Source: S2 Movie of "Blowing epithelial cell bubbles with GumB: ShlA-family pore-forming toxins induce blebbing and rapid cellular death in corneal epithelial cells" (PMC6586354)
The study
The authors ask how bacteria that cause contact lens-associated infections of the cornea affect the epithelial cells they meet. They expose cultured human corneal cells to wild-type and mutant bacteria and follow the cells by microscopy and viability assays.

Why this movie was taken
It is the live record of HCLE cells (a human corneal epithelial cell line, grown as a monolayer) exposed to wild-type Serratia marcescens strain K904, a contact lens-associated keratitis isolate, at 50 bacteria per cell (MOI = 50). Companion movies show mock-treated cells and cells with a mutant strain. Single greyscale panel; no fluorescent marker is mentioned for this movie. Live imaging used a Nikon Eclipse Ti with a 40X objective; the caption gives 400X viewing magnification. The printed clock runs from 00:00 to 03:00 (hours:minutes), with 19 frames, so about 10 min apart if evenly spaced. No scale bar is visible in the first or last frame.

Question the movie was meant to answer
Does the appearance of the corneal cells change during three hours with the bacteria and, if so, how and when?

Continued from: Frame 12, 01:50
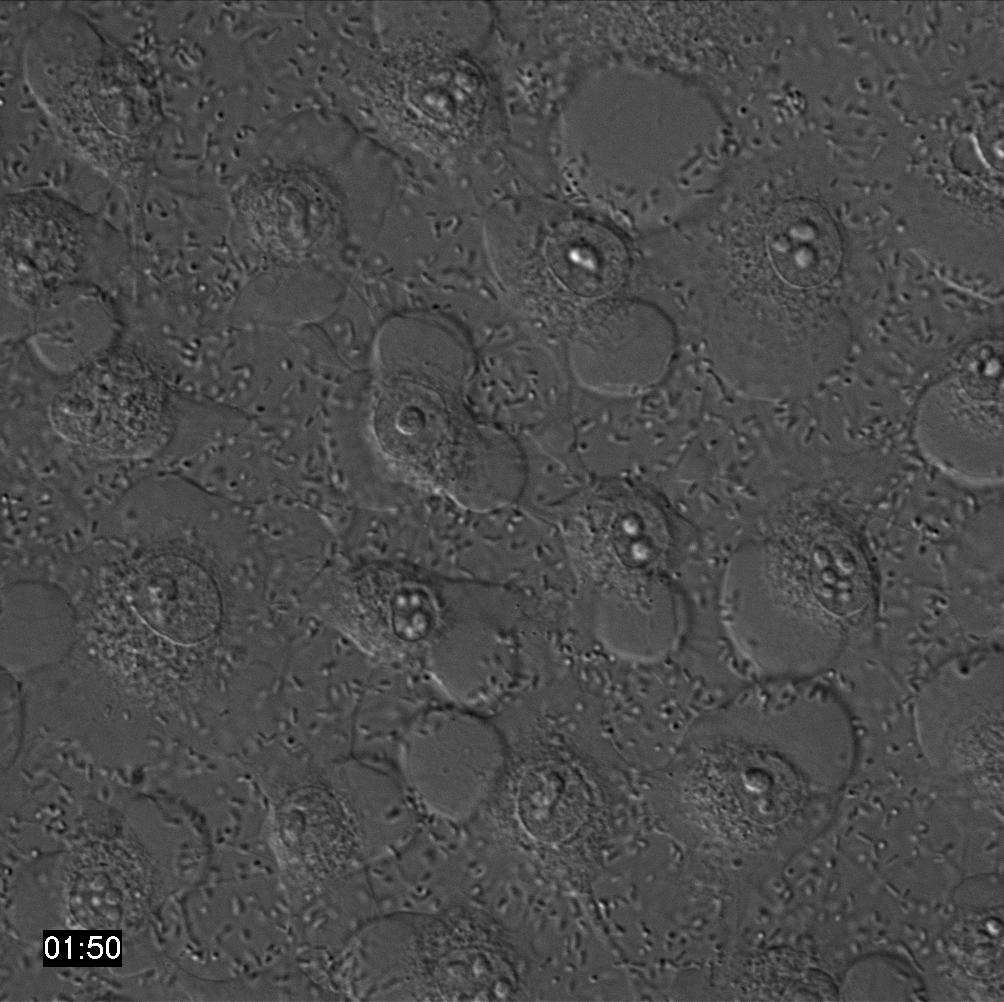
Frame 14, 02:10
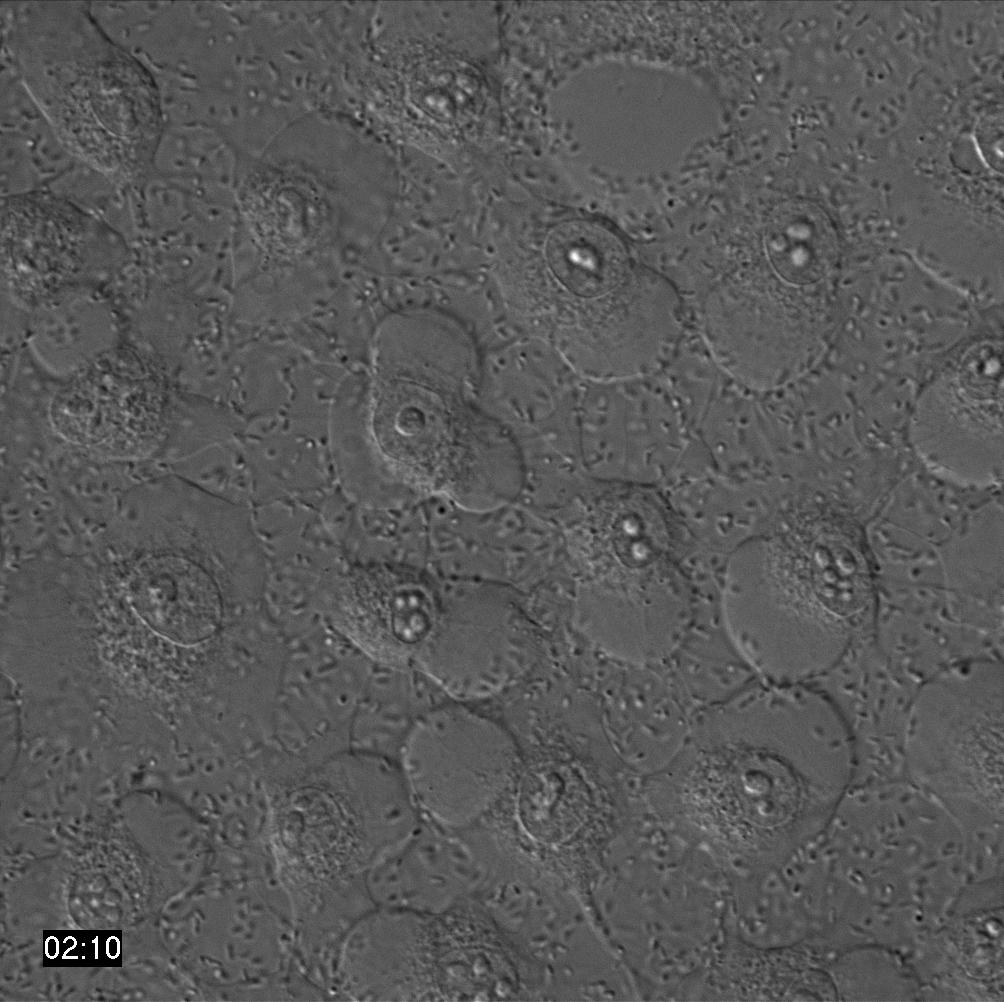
More cells are now widening their blebs at the base, so several domes are becoming continuous with the cell body instead of bulging from it on a neck, as the upper-left cell's did earlier. In the cell with one bright, irregular nucleolus, the notch beside the lower bleb opens by 02:00 and is gone by 02:10, and fine granules extend toward the dome. The cells with two and five nucleoli also broaden their domes, the latter mostly by 02:00. Probably more membrane is peeling from the cortex, letting fluid and some organelles spread into the bleb. The two-lobed central cell barely changes, so the plateau noted at 01:50 holds only for some cells.

The dome beside the broad left-hand cell is still widening at 02:00 as its margin grows faint, and by 02:10 its outline can no longer be traced, through flattening, merging, rupture or focus. Focus probably also moved toward the substrate, because fine strands and thin outlines are visible again; some tethers I thought lost at 01:10 may only have been out of focus.

Rods now dot many dome margins, perhaps attached or trapped there. Nuclei and nucleoli remain distinct, without obvious fragmentation.

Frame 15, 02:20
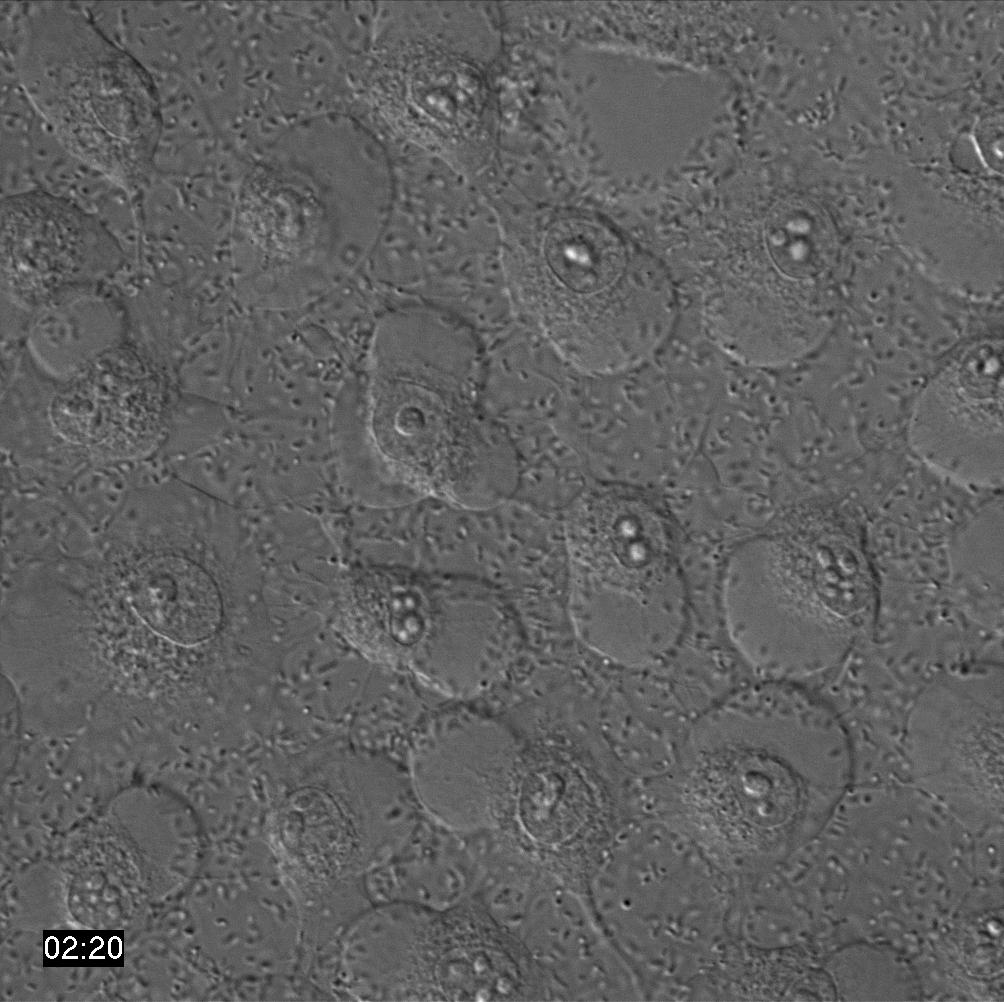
The cells are no longer simply expanding: some blebs are merging further into the cell body, and a few are drawing in. The cell with one bright, irregular nucleolus now has one smooth, egg-shaped outline around body and dome. Its three-nucleolus neighbour follows, as fine granules spread into the dome while the far edge pulls back toward the nucleus. Probably the bleb neck has opened, letting cytoplasm and organelles redistribute; the shrinkage could reflect fluid loss, some cortical recovery or a shifted focal plane.

Between these cells and the two-nucleolus cell below, the thin rounded and angular outlines have mostly gone, suggesting that residual margins retracted or gave way, although focus could hide such thin structures. Elsewhere a new curved outline borders a patch of rods, so peripheral remodelling continues. The dome of the lower-left cell remains rounded and is more sharply defined, so deflation is not general. Nuclei hold nearly the same size over this interval; their nucleoli stay as compact and bright as they became in the first 49 minutes, and viability remains unknown.

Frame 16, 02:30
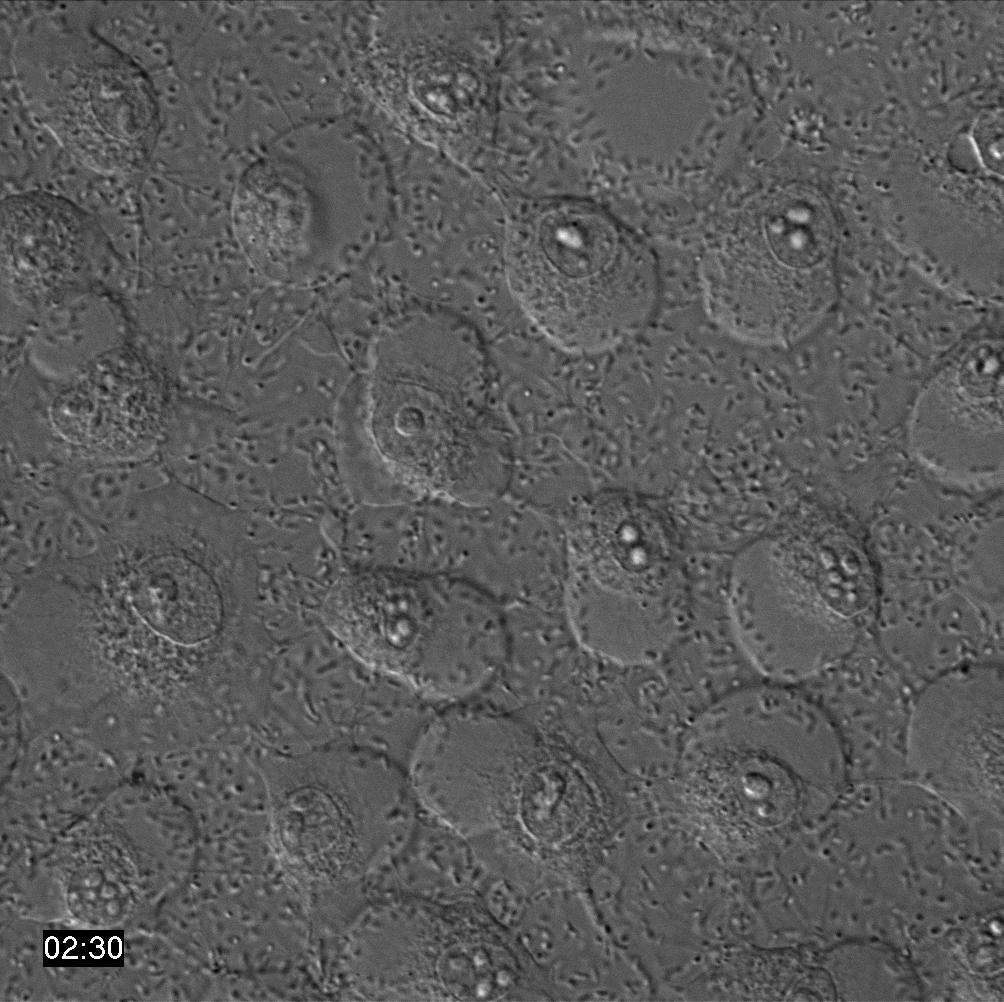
Two neighbouring cells are now drawing in as whole bodies, which strengthens the partial shrinkage suspected at 02:20. The cell with one bright, irregular nucleolus becomes rounder and smaller: its far edge pulls back toward the nucleus, which is itself nearly a tenth narrower. Its three-nucleolus neighbour shortens too, and granules now fill nearly all of its former dome. Both margins stay continuous, so this looks more like fluid loss or renewed contraction than bursting, though small leaks would be invisible and a focus shift could exaggerate the change.

Mixing is spreading: in a lower cell, fine granules enter a formerly clear dome as its upper edge merges with the body, probably because its neck has widened. The six-nucleolus cell's dome remains large and clear, so the cells are not in step.

Rods have gathered in the newly exposed space above the six-nucleolus cell. They also encroach on the smooth face of the largest bleb, near the top, which loses about a third of its clear area. Its outer edge is not drawing in to match, so rods are probably collecting on it or under its overhang, with focus contributing. Other nuclei remain intact, without fragmentation.

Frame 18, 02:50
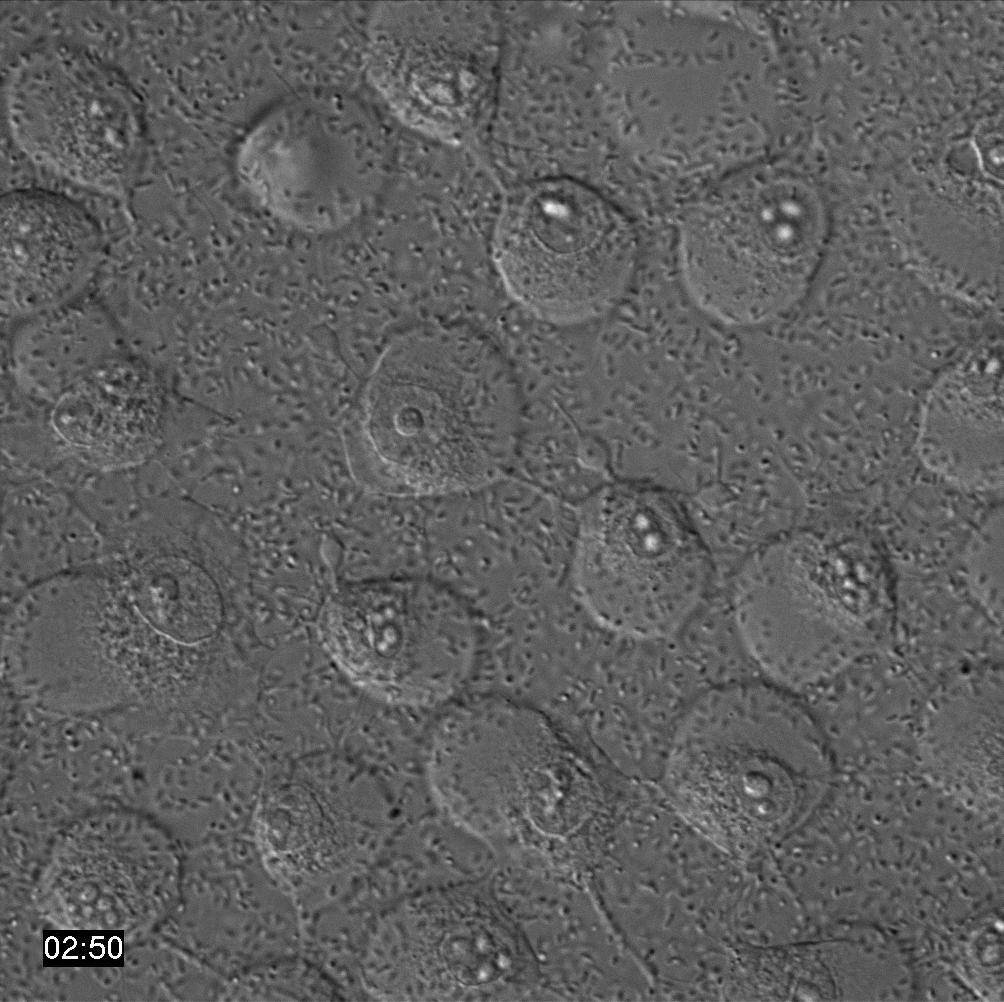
The cells are rounding up into single swollen bodies, with cytoplasm and blebs increasingly sharing one outline. The cell with two bright nucleoli loses the boundary between granules and clear dome, the lower-left cell does the same, and the two-lobed central cell smooths its lobes into a broad margin. Probably the cortex separating body from bleb has given way, letting organelles mix while tension rounds the cell.

The upper-left cell with the large side dome has become a sphere by 02:40 and is blurred by 02:50, so it has probably risen as its adhesions weakened; it has not floated off. Threads still tether several others.

The six-nucleolus cell keeps a clear dome, so timing remains uneven. The broad left-hand cell's dome is again sharply outlined and larger than before it faded, making flattening or focus likelier than rupture at 02:10. Rods now fill most gaps. Some nuclear outlines blur, probably from the cells' changing height, but nucleoli persist without evident fragmentation. Death remains unproven.

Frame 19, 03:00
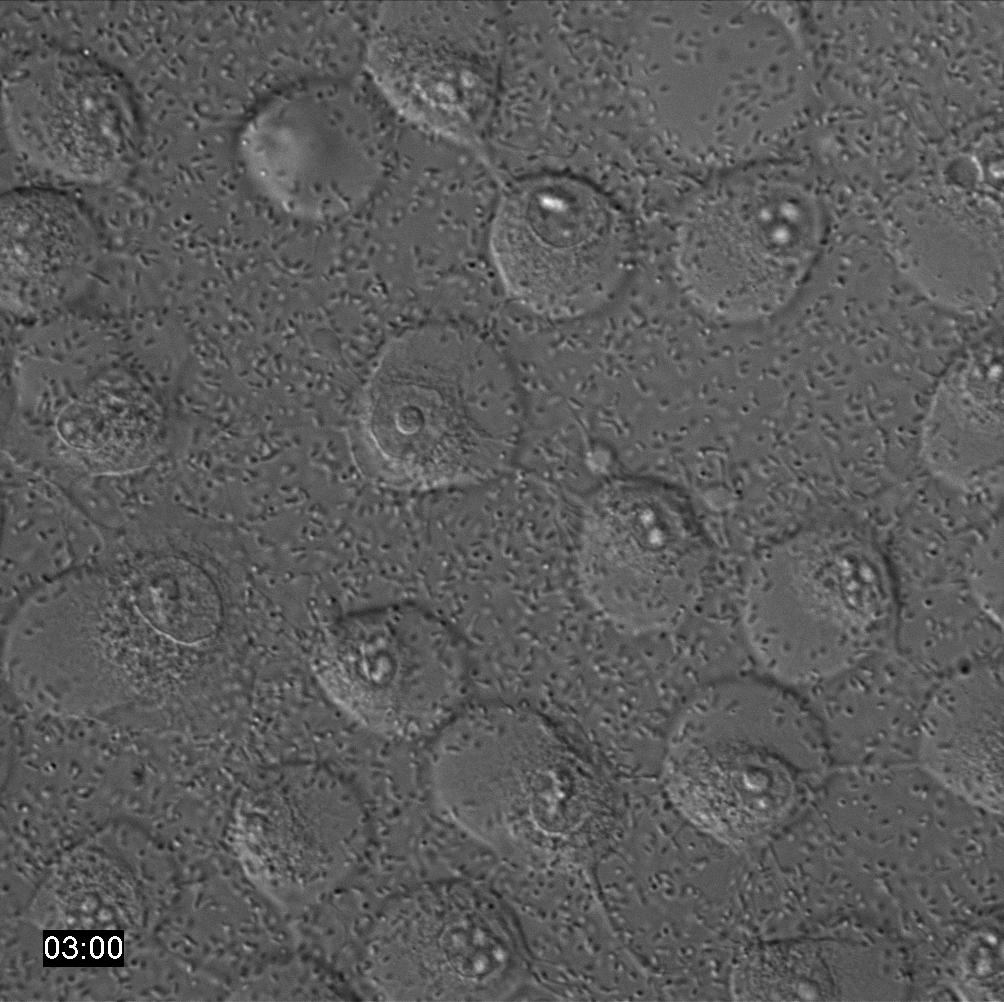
The cells are losing more of their anchors, and those released round up as swollen bodies that stay on the substrate. The five-nucleolus cell loses its thin stalked process and shifts away from that side, while a cell below it loses its tail and becomes a broad, rounded body with a blurred nucleus, probably because it has risen. The upper-left corner cell also loses its trailing thread. Residual tension probably pulls cells round as adhesions fail, though focus could hide fine tethers. Others remain linked by taut strands, and the six-nucleolus and broad left-hand cells keep clear domes.

Over three hours, then, the sheet retracted from about 00:10–00:20, blebbed from 00:40, ballooned, then merged blebs into cell bodies and rounded up unevenly, while rods filled the gaps. Nuclei and nucleoli compacted early but do not visibly fragment, which fits surface and osmotic damage better than classic apoptosis. In the companion mock movie cells keep crawling without blebbing, and with the mutant they stay free of widespread ballooning even as rods become crowded, so the wild-type bacteria, not imaging or crowding alone, probably drive the change. Whether the cells are dead, and which bacterial factor is responsible, needs viability assays and defined mutants.

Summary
Corneal epithelial cells form a barrier by staying spread, joined to neighbours and anchored below, while an actin cortex supports the membrane. At 00:00 the sheet is largely intact, with few rods in focus. One cell edge is already drawing back at 00:10, thin margins retract in several cells by 00:20, and gaps open and merge by 00:30–00:40, leaving cells tethered by fine strands. As the cells pull in, nucleoli become smaller and more refractile and in some cells crowd together, so nuclei probably compact or round up. Blebs begin by 00:40 and are common by 00:49, probably where membrane separates from cortex. Many persist and enlarge to 01:40, which suggests fluid entry and failed cortical repair, and several plateau by 01:50. The first bleb neck opens by 01:30; others follow from 02:00–02:20, and granules spread into formerly clear domes. From 02:30 to 03:00 many cells round up unevenly as tethers release, yet most remain in place. Rods fill the gaps by 02:50, probably through growth plus settling. Nuclei do not visibly fragment, which gives no support for classic apoptosis but does not prove another kind of death.

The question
Yes: the corneal cells change strongly, and this movie answers that, and roughly when, clearly at ten-minute resolution. The cells are flat and contiguous at 00:00, retracting at 00:10–00:20, separated and blebbing at 00:49, ballooned at 01:40, mixing cytoplasm into blebs widely by 02:20 and mostly rounded at 03:00. Focus shifts blur the onset of retraction and the loss of thin tethers, but not the overall sequence. The movie only partly answers how: cortical failure and water entry are inferences. Alone it cannot show cause, but the companions help. Mock-treated cells ruffle and crawl for three hours without blebbing, and cells with the ΔgumB mutant show no widespread ballooning although rods become crowded late. So the change probably needs a GumB-dependent activity, not just bacteria nearby. Each is one field, the mock cells are sparser and the mutant cells drift out of focus late. Which factor acts and whether cells die need defined mutants and viability assays.

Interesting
Blebs last for tens of minutes, and granules later enter some of them. This could mean the cortex first fails to rebuild under the bleb, then gives way at its neck. I am fairly sure of the sequence, less of the mechanism. In other cells, blebs are drawn back in 1–2 minutes (PMC4632591). Live F-actin and membrane labels, faster imaging, blebbistatin and osmotic protectants of graded size would separate contraction from pore-driven swelling.

Neighbours respond at different times: the broad left-hand cell is still well spread at 00:49 and balloons later. The difference is clear; its cause is unknown and could be local bacterial dose, cell-cycle stage or stronger adhesion. Tracking single cells with fluorescent bacteria, a cell-cycle reporter and a permeability dye would test this.

Nucleoli change before most blebs appear. Loss of nuclear volume, nucleolar stress or simple rounding of the nucleus could each do this; the brightening is clear, its meaning is not. A nuclear volume label and a nucleolar marker would tell them apart.

Rods line many bleb margins from 01:40 to 02:20, perhaps by attachment to newly exposed membrane, trapping or invasion. The pattern is visible, but its meaning is uncertain. Confocal stacks with inside/outside bacterial staining and washing would distinguish these.

